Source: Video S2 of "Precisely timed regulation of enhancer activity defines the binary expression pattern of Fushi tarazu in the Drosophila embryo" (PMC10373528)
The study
The authors use live imaging of early Drosophila melanogaster embryos to ask how two enhancers of the ftz gene, called zebra and autoregulatory, are coordinated in time. They follow Ftz protein and transcription together in single nuclei.

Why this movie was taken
It shows the activity of the autoregulatory enhancer on its own, in a whole-embryo view. A single-copy transgene has this enhancer driving a ftz transcription unit with 24 MS2 loops. Maternal MCP-mCherry-NLS binds the loops and also marks all nuclei. Only the mCherry signal is shown: nuclei in blue, transcription dots accentuated in yellow. Endogenous Ftz is also tagged (LlamaTag with GFP), but that channel is not displayed. There is one panel, a maximum-intensity confocal projection of a slightly flattened embryo. The printed clock is in minutes relative to the onset of gastrulation, from -24 to 8 min. Scale bar 20 µm. Anterior is not labelled.

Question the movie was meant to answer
When and where in the embryo is this enhancer reporter transcribed?

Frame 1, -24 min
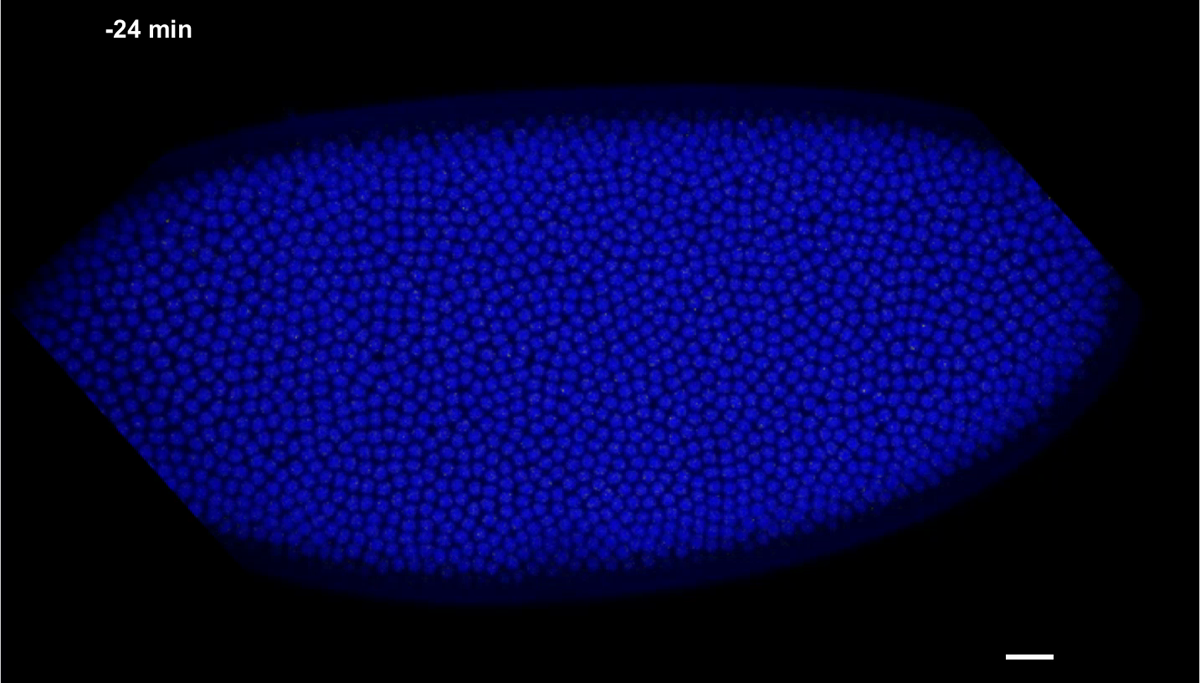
The embryo is a blastoderm in nuclear cycle 14: a single layer of closely packed nuclei under the surface, which at this stage is normally being partitioned into cells by ingrowing membrane. From other work, the pair-rule gene ftz is expressed here in seven stripes. Its zebra enhancer reads earlier patterning factors, while its autoregulatory enhancer binds Ftz itself with the cofactor Ftz-F1, so that Ftz can sustain its own expression. The transgene isolates the second enhancer: when polymerases transcribe the reporter, nascent RNA loops gather MCP-mCherry into a bright spot at the locus, one per nucleus for a single copy. Endogenous Ftz still supplies the input, although its level is not displayed.

At 24 min before gastrulation, the enhancer shows no patterned activity. Nuclei are evenly filled with MCP-mCherry across the embryo, and none of the axis stands out as a stripe. The faint specks, often several per nucleus and scattered everywhere, are probably accentuated MCP background or small aggregates, though weak sporadic transcription cannot be excluded. The silence fits an enhancer waiting for enough Ftz, or for a cofactor or timing signal; this frame cannot separate these. The test is when bright single spots appear, and whether they form stripes.

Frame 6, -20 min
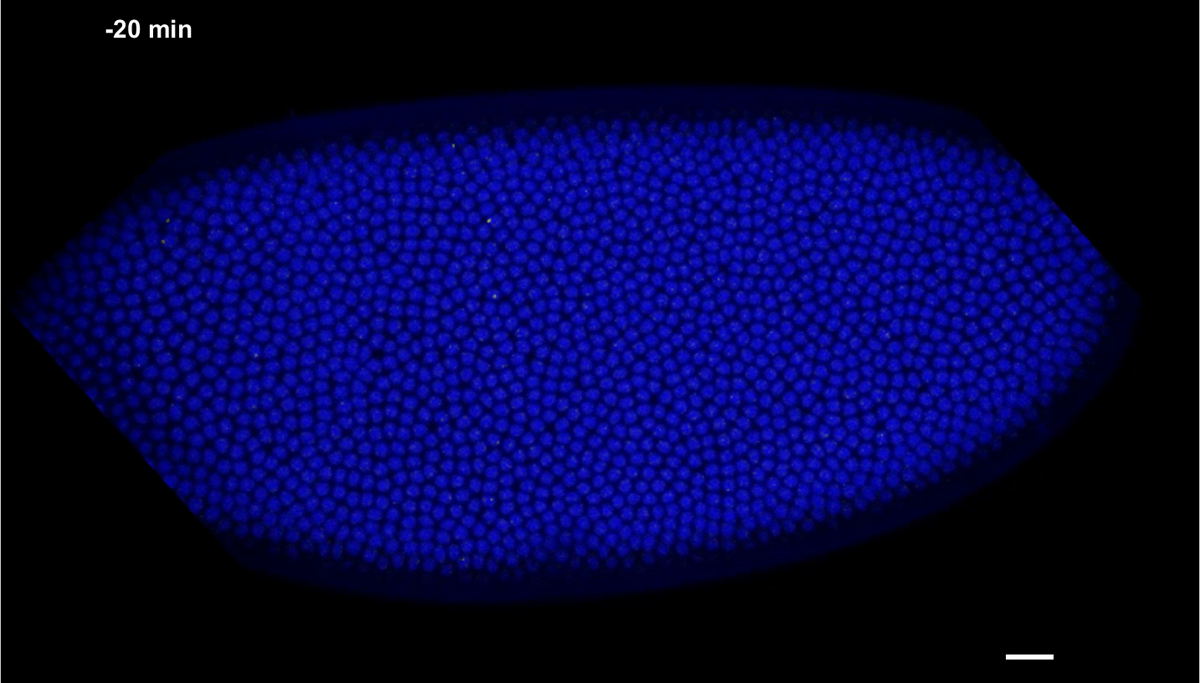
The autoregulatory enhancer is silent in almost every nucleus, but a few loci are probably starting to fire along one line across the embryo's axis, a little off mid-embryo. By -20 min, three brighter, single spots sit there in separate nuclei. Two of them were already present at -21 min, so those two are more than single-frame flicker, as expected when a locus keeps loading polymerases. The same line already held about five single spots at -22 min, some of them near the opposite edge of the embryo. Bands of equal width elsewhere hold only stray ones, so this is the first hint of a stripe rather than scattered MCP background. Their neighbours stay dark, so each nucleus is probably crossing its activation threshold independently.

Two other spots near one end have persisted at nearly fixed positions since the first minutes. They could be early transcription or stable MCP aggregates.

The scattered faint specks have become sparser, which favours the earlier reading of most of them as background. The nuclei have not divided, so the enhancer stays largely off within an uninterrupted interphase.

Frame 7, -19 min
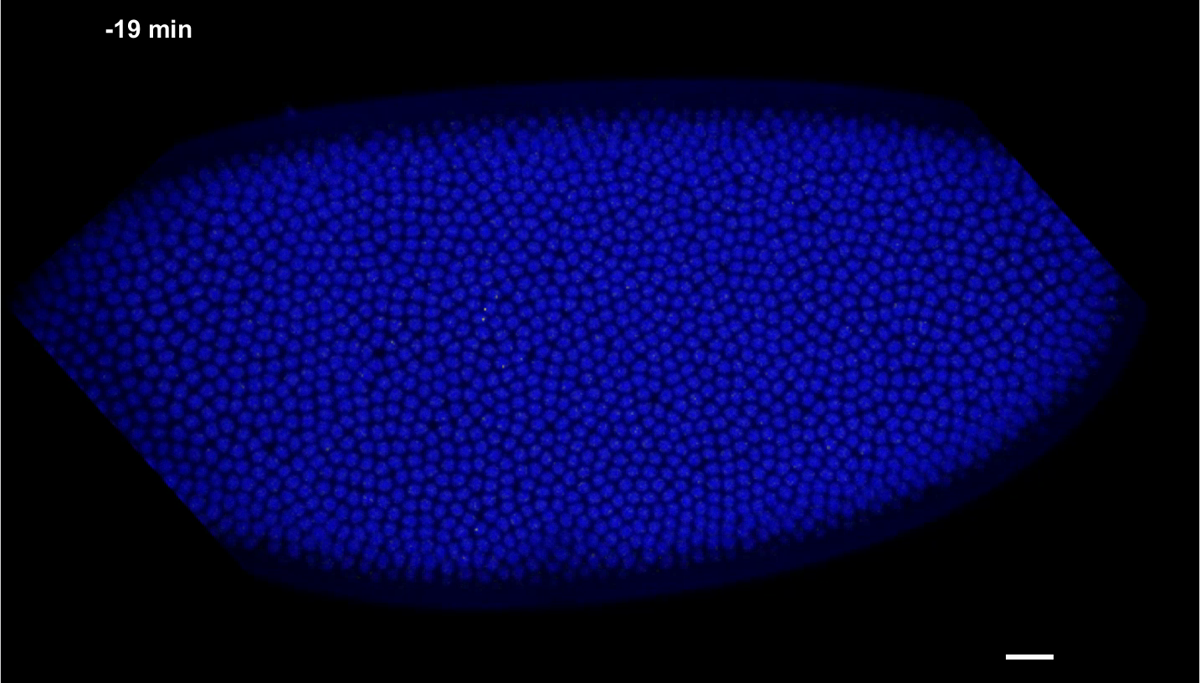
The autoregulatory enhancer is still off in nearly all nuclei, and its activity is sparse and intermittent. At -19 min, two of the three candidate spots from the previous minute are no longer evident and the third is dimmer, while a few small spots appear in other nuclei. About five of the eight brightest single spots in the embryo lie along the same line across the axis, several clustered a little off mid-embryo and one much farther across the embryo's width. Recurrence in so narrow a band is hard to explain by background and makes an incipient stripe likely, although only a handful of its nuclei are lit.

The loci are probably firing in separate bursts, perhaps because Ftz or a cofactor is still limiting; the displayed signal cannot tell which. Individual spots could still be MCP flicker, since faint specks persist across the embryo.

The pair near one end has also disappeared, which weakens the stable-aggregate reading, although the embryo shifted slightly and they may have left the imaged depth.

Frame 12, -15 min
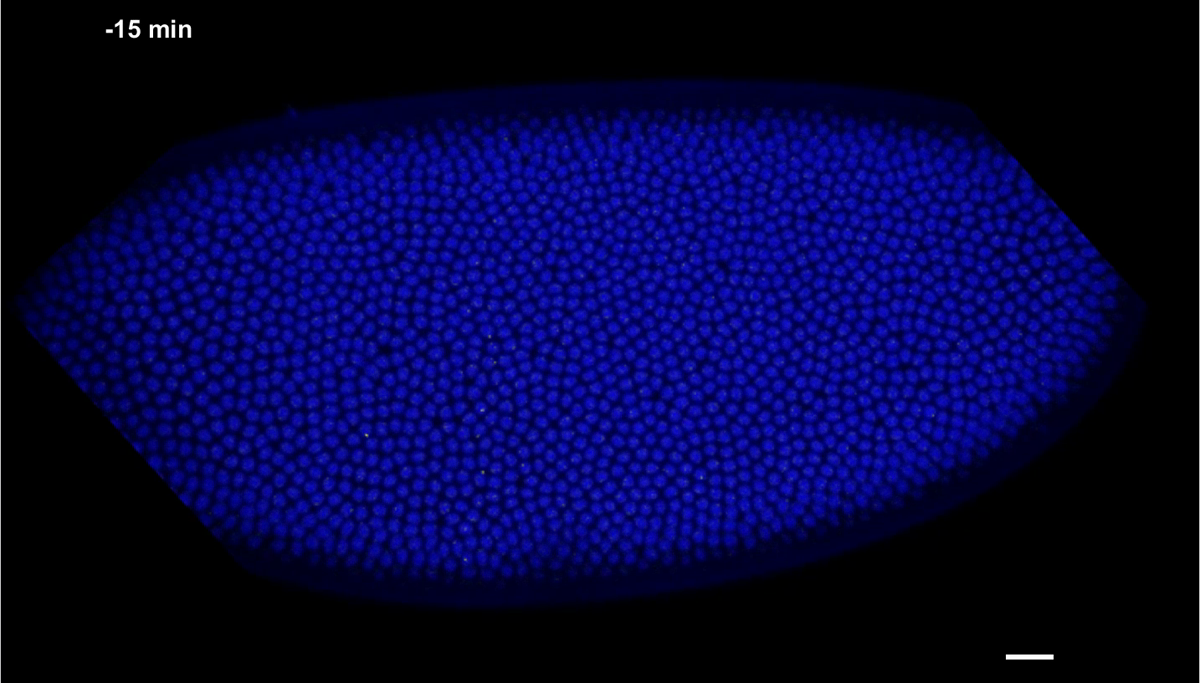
The autoregulatory enhancer is firing in one narrow band, though only a few nuclei are active at once. From -18 to -15 min, small single spots keep appearing along the line across the axis noted earlier, slightly off mid-embryo. By -15 min several are scattered along it, mostly in one half of the embryo's width. Random MCP background should not keep favouring one line, so this strengthens the incipient-stripe reading, although the spots remain faint.

Most neighbours stay dark, but a locus that lights up usually stays lit: about 70% of the brighter spots are still present in the next frame, roughly 50 s later, and one lasts from -16 min through this frame. Firing episodes therefore often last a minute or more, and the sparseness reflects how few nuclei have switched on. Probably Ftz there permits occasional firing, but the level of Ftz or a cofactor does not yet suffice in most nuclei.

Outside the band, toward the nearer end, three bright single spots appear in separate nuclei at -16 min, all in the same half of the embryo's width; one of them persists to -15 min. They may be the first loci of a second stripe, but so few cannot show that. Elsewhere the enhancer remains essentially silent.

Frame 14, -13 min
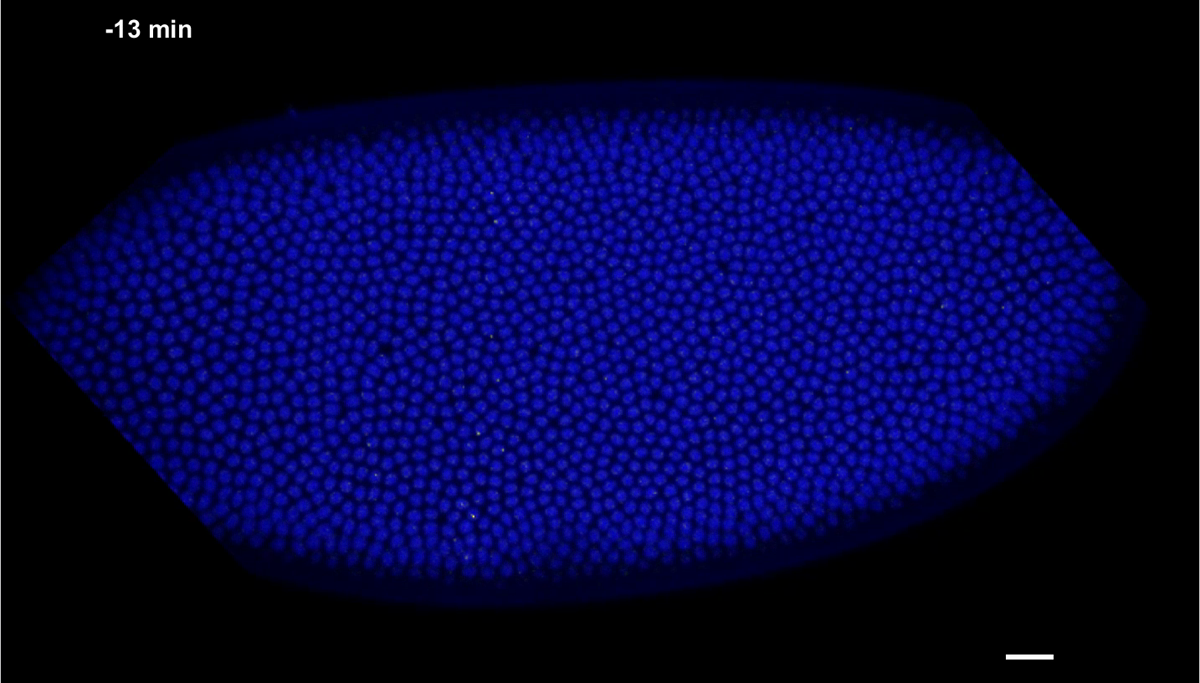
The autoregulatory enhancer is now firing along most of the length of one narrow stripe, though still in only a minority of its nuclei. At -14 min a tight cluster of loci lit up near one edge of the embryo and a couple appeared in line near the opposite edge. By -13 min about nine single spots line up across the axis, with gaps between them. This alignment makes patterned transcription more likely than MCP background, and activity is no longer mostly confined to one half of the embryo's width.

The cluster has partly dimmed within a minute, although its brightest locus stays lit, and loci elsewhere in the band are active, so firing remains intermittent from nucleus to nucleus. Nuclei in this stripe are probably reaching a permissive state of Ftz and cofactor before the rest, but not in synchrony.

Nearer the closer end, the one spot that outlasted its early companions persists more weakly, now with a faint neighbour, which is still too little to call a second stripe. A few faint spots toward the far end are equally ambiguous.

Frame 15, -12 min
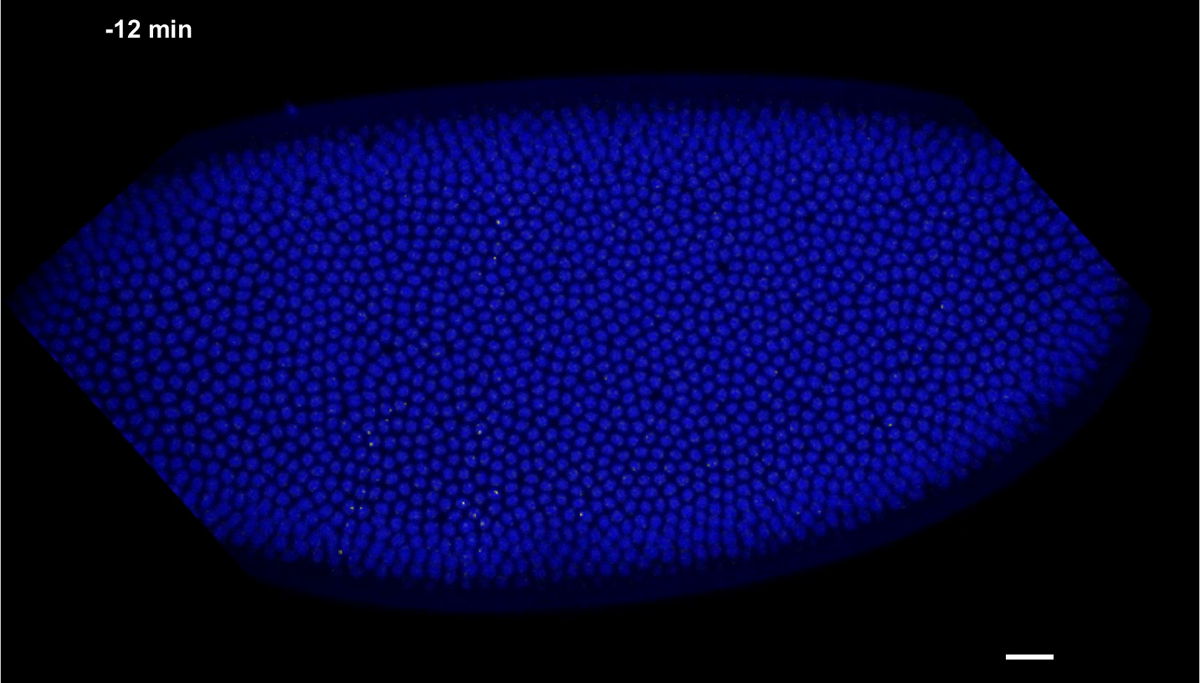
The autoregulatory enhancer is probably starting a second stripe. Toward the nearer end, where a few early spots and then one with a faint neighbour had been too little to call, about eight to ten loci now lie roughly in line across the axis, all in the same half of the embryo's width. This favours the earlier spots being true early loci. The new line lies about seven or eight nuclei from the first, close to the pair-rule repeat known for ftz, as expected if the reporter reads endogenous Ftz.

The first stripe has not filled in. Its loci are active near both edges, densest on the side where the second line is appearing, while spots near its middle have faded. Nuclei therefore still seem to fire in bursts, and the stripes are probably reaching permissive conditions at different times.

One spot toward the far end persists from -13 min and a few others are scattered, but they form no stripe.

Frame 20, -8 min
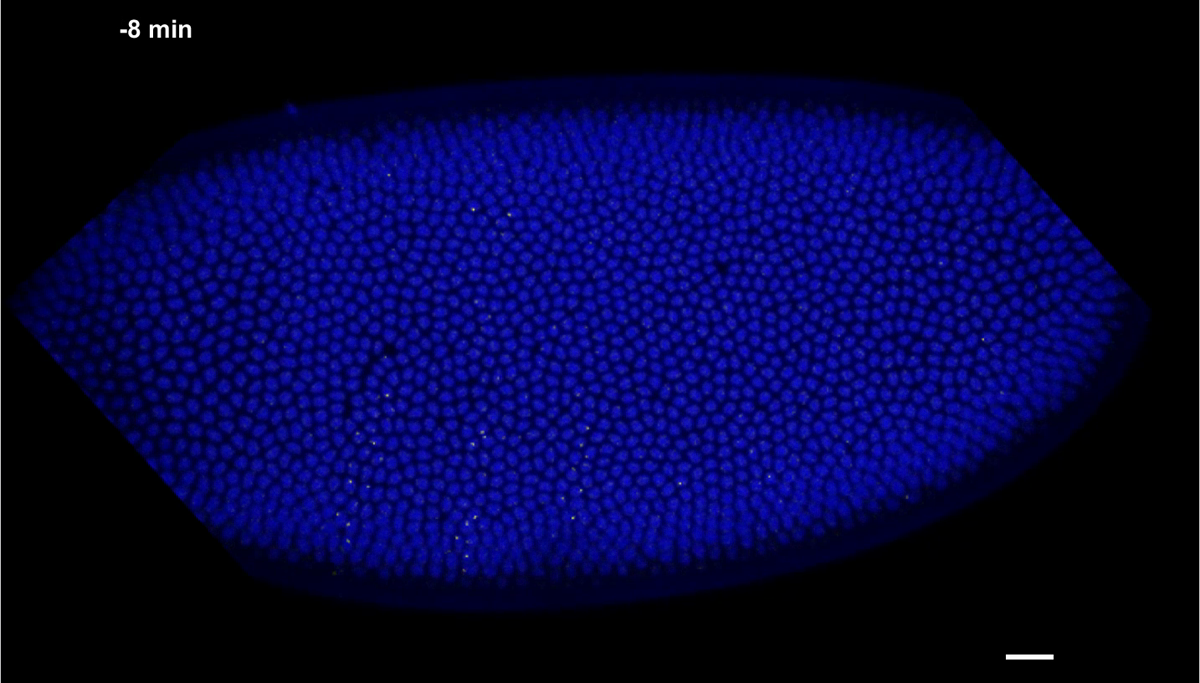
The autoregulatory enhancer is now probably firing in a third stripe. On the mid-embryo side of the first stripe, where only isolated spots had shown, about half a dozen single loci line up across the axis by -8 min, spaced from the first stripe much as the second is. This regular repeat strengthens the reading that the reporter follows endogenous Ftz stripes, and the staggered appearance suggests each stripe becomes permissive at its own time.

The second stripe has gained loci and is now about as clear as the first. All three are densest in the same half of the embryo's width. In the other half, the first stripe keeps a few active loci and the second only a stray one. This could reflect a dorsoventral difference in timing, or poorer detection there from imaging depth.

Most nuclei within the stripes remain dark. Of the brighter loci, about three quarters are still lit in the next frame and roughly half are lit again or still several minutes later, so activity turns over gradually and single firing episodes probably last minutes. Toward the far end, scattered spots form no stripe.

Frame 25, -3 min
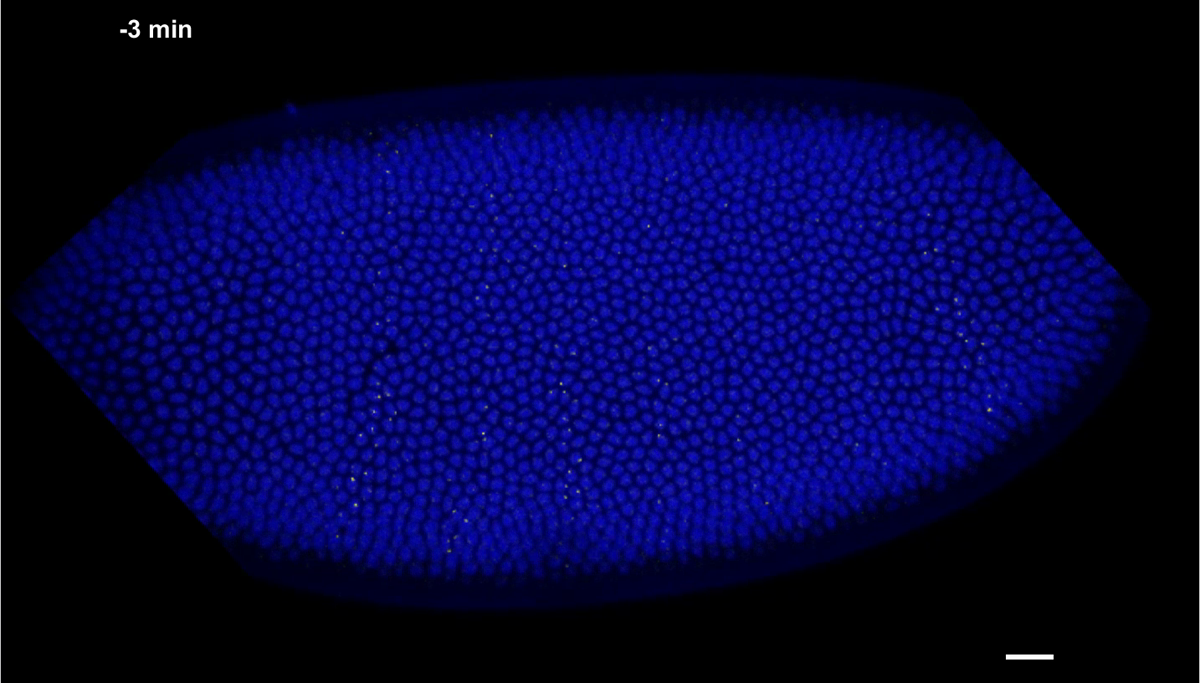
The autoregulatory enhancer has switched on in a fourth clear stripe, this one near the far end. Several loci appeared there by -7 min. By -5 min they formed a curved line across the axis, which holds about ten firing nuclei through -3 min. The far-end spots I could not classify earlier were therefore probably its first loci.

The second stripe now has active loci along most of the embryo's width, and the first has regained some in the half that was sparse. Since those loci are detectable, imaging depth alone does not explain the earlier bias; later or rarer firing there probably contributed.

Beyond the third stripe, at the same spacing, a thinner fifth line of about half a dozen bright loci has held since -5 or -4 min. Next to it, a few loci near one edge have been lit since about -7 min, probably the start of another stripe. Counting both, the gap before the far-end stripe has room for one more, making seven. That layout suggests the far end is posterior, with stripe 7 filling before its inner neighbours, so activation does not simply sweep along the axis. Most nuclei within each stripe are still dark at any moment, so firing remains sparse.

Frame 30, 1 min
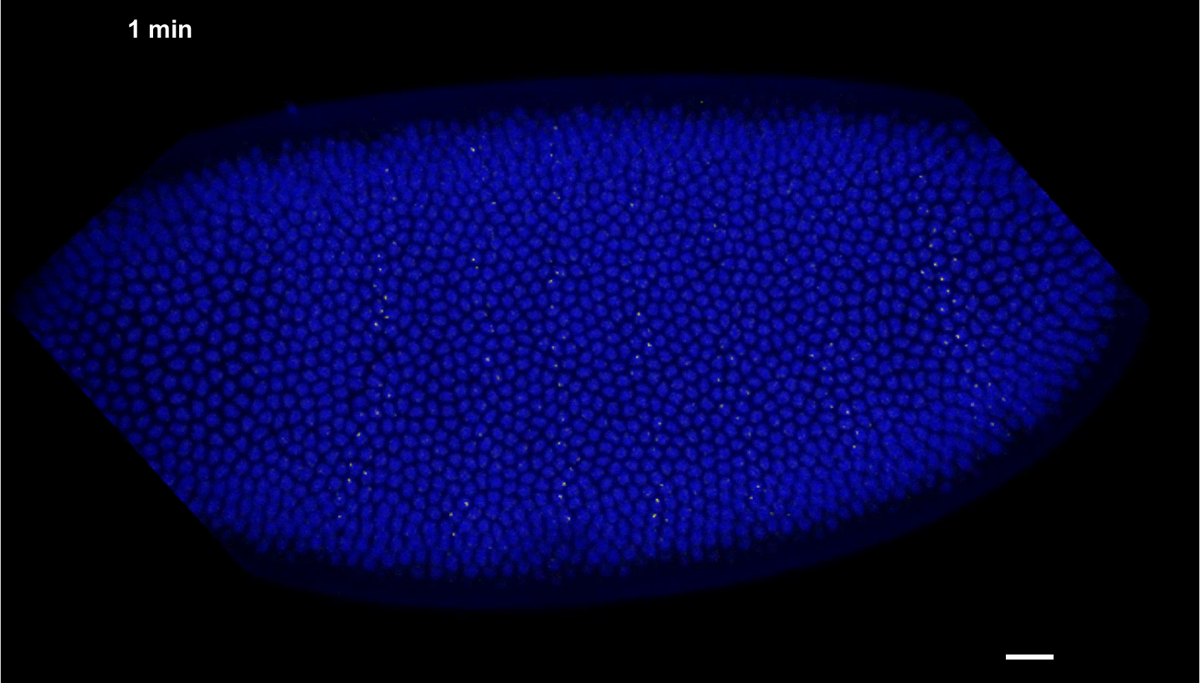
The autoregulatory enhancer is now firing in what looks like all seven ftz stripes as gastrulation begins. Stripe 4 has become a line of more than ten active loci. Just anterior to stripe 7, loci of stripe 6 appeared from -2 min and now form an oblique line. Between them, the edge loci of stripe 5 have been joined by others over the last few minutes, so that it now holds about as many as stripe 6, though nearly all in one half of the embryo's width. This supports placing posterior at the far end, and suggests that stripes 2, 1, 3 and 7 filled before 4, 6 and 5, although stripe 5 had its first few loci early.

Stripe 3 now has loci along nearly the full width, and stripe 7 has also extended into the half that was sparse, so the earlier bias was at least partly later activation. Probably each stripe's nuclei become permissive as local Ftz matures, with a shared cofactor possibly setting the late window.

Most nuclei in the stripes stay dark, while about three quarters of the bright loci remain lit from one frame to the next, so the pattern widens by recruiting more loci rather than by synchronized firing. No furrow is evident in this view yet.

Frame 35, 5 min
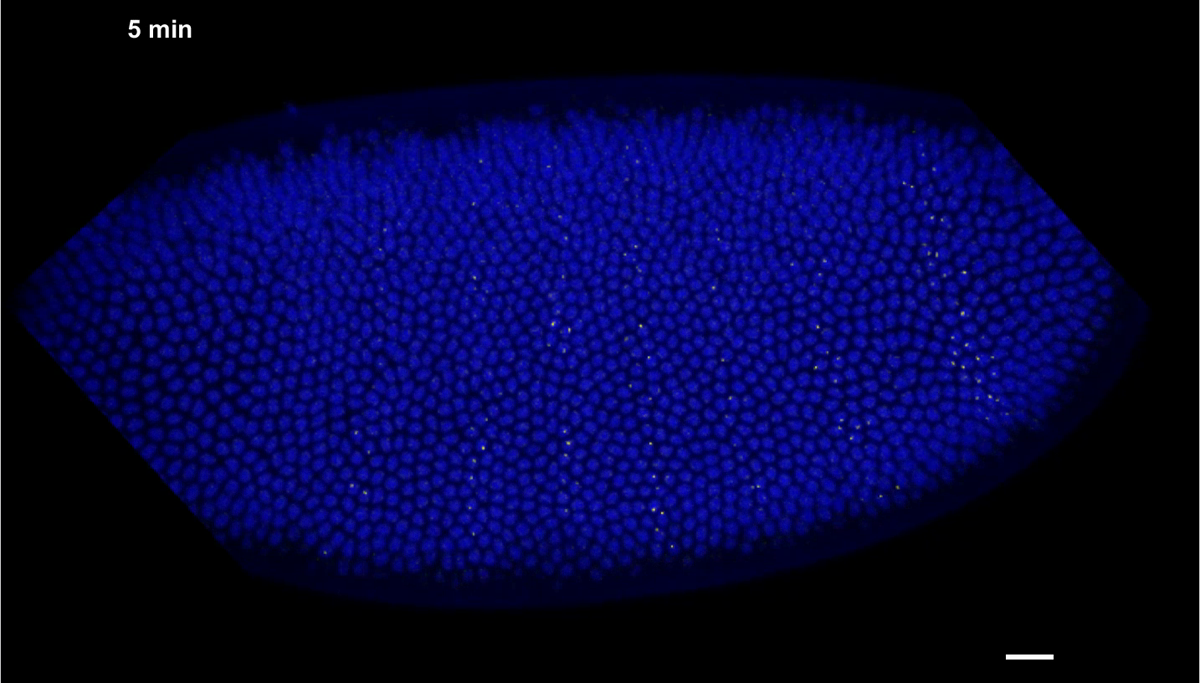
The autoregulatory enhancer keeps firing in seven stripes, but the balance of activity is shifting toward the posterior. Stripe 1 is thinning: the tight run of loci midway across its width at 1 min dims over the next minutes, and its active loci fall from about thirty around -1 min to about twelve by 5 min, mostly toward one edge. The nuclei there are still in view and nearly as bright as before, so loss of tissue from the image does not explain it. Its loci may be entering a quieter phase, although a small depth change as gastrulation starts could hide weak spots.

Stripe 7 stays the densest, stripe 4 keeps loci along most of its width, and stripe 6 is now a clear oblique line. Stripe 5 remains fairly sparse, but its loci keep returning at the expected position, which supports counting it as a real stripe.

About a quarter of the bright loci go dark from one frame to the next and others replace them, so the stripes persist through repeated firing episodes. The nuclear sheet has begun to slide across the axis, away from one long edge and toward the other, at about 3 µm/min by 5 min. In other embryos the lateral cells shift as a cohort toward the invaginating ventral furrow (PMC4846315), so the receiving edge is probably ventral, though rolling of the embryo is possible. Nuclei along the edge left behind have pulled inward and look crowded; no furrow is resolved.

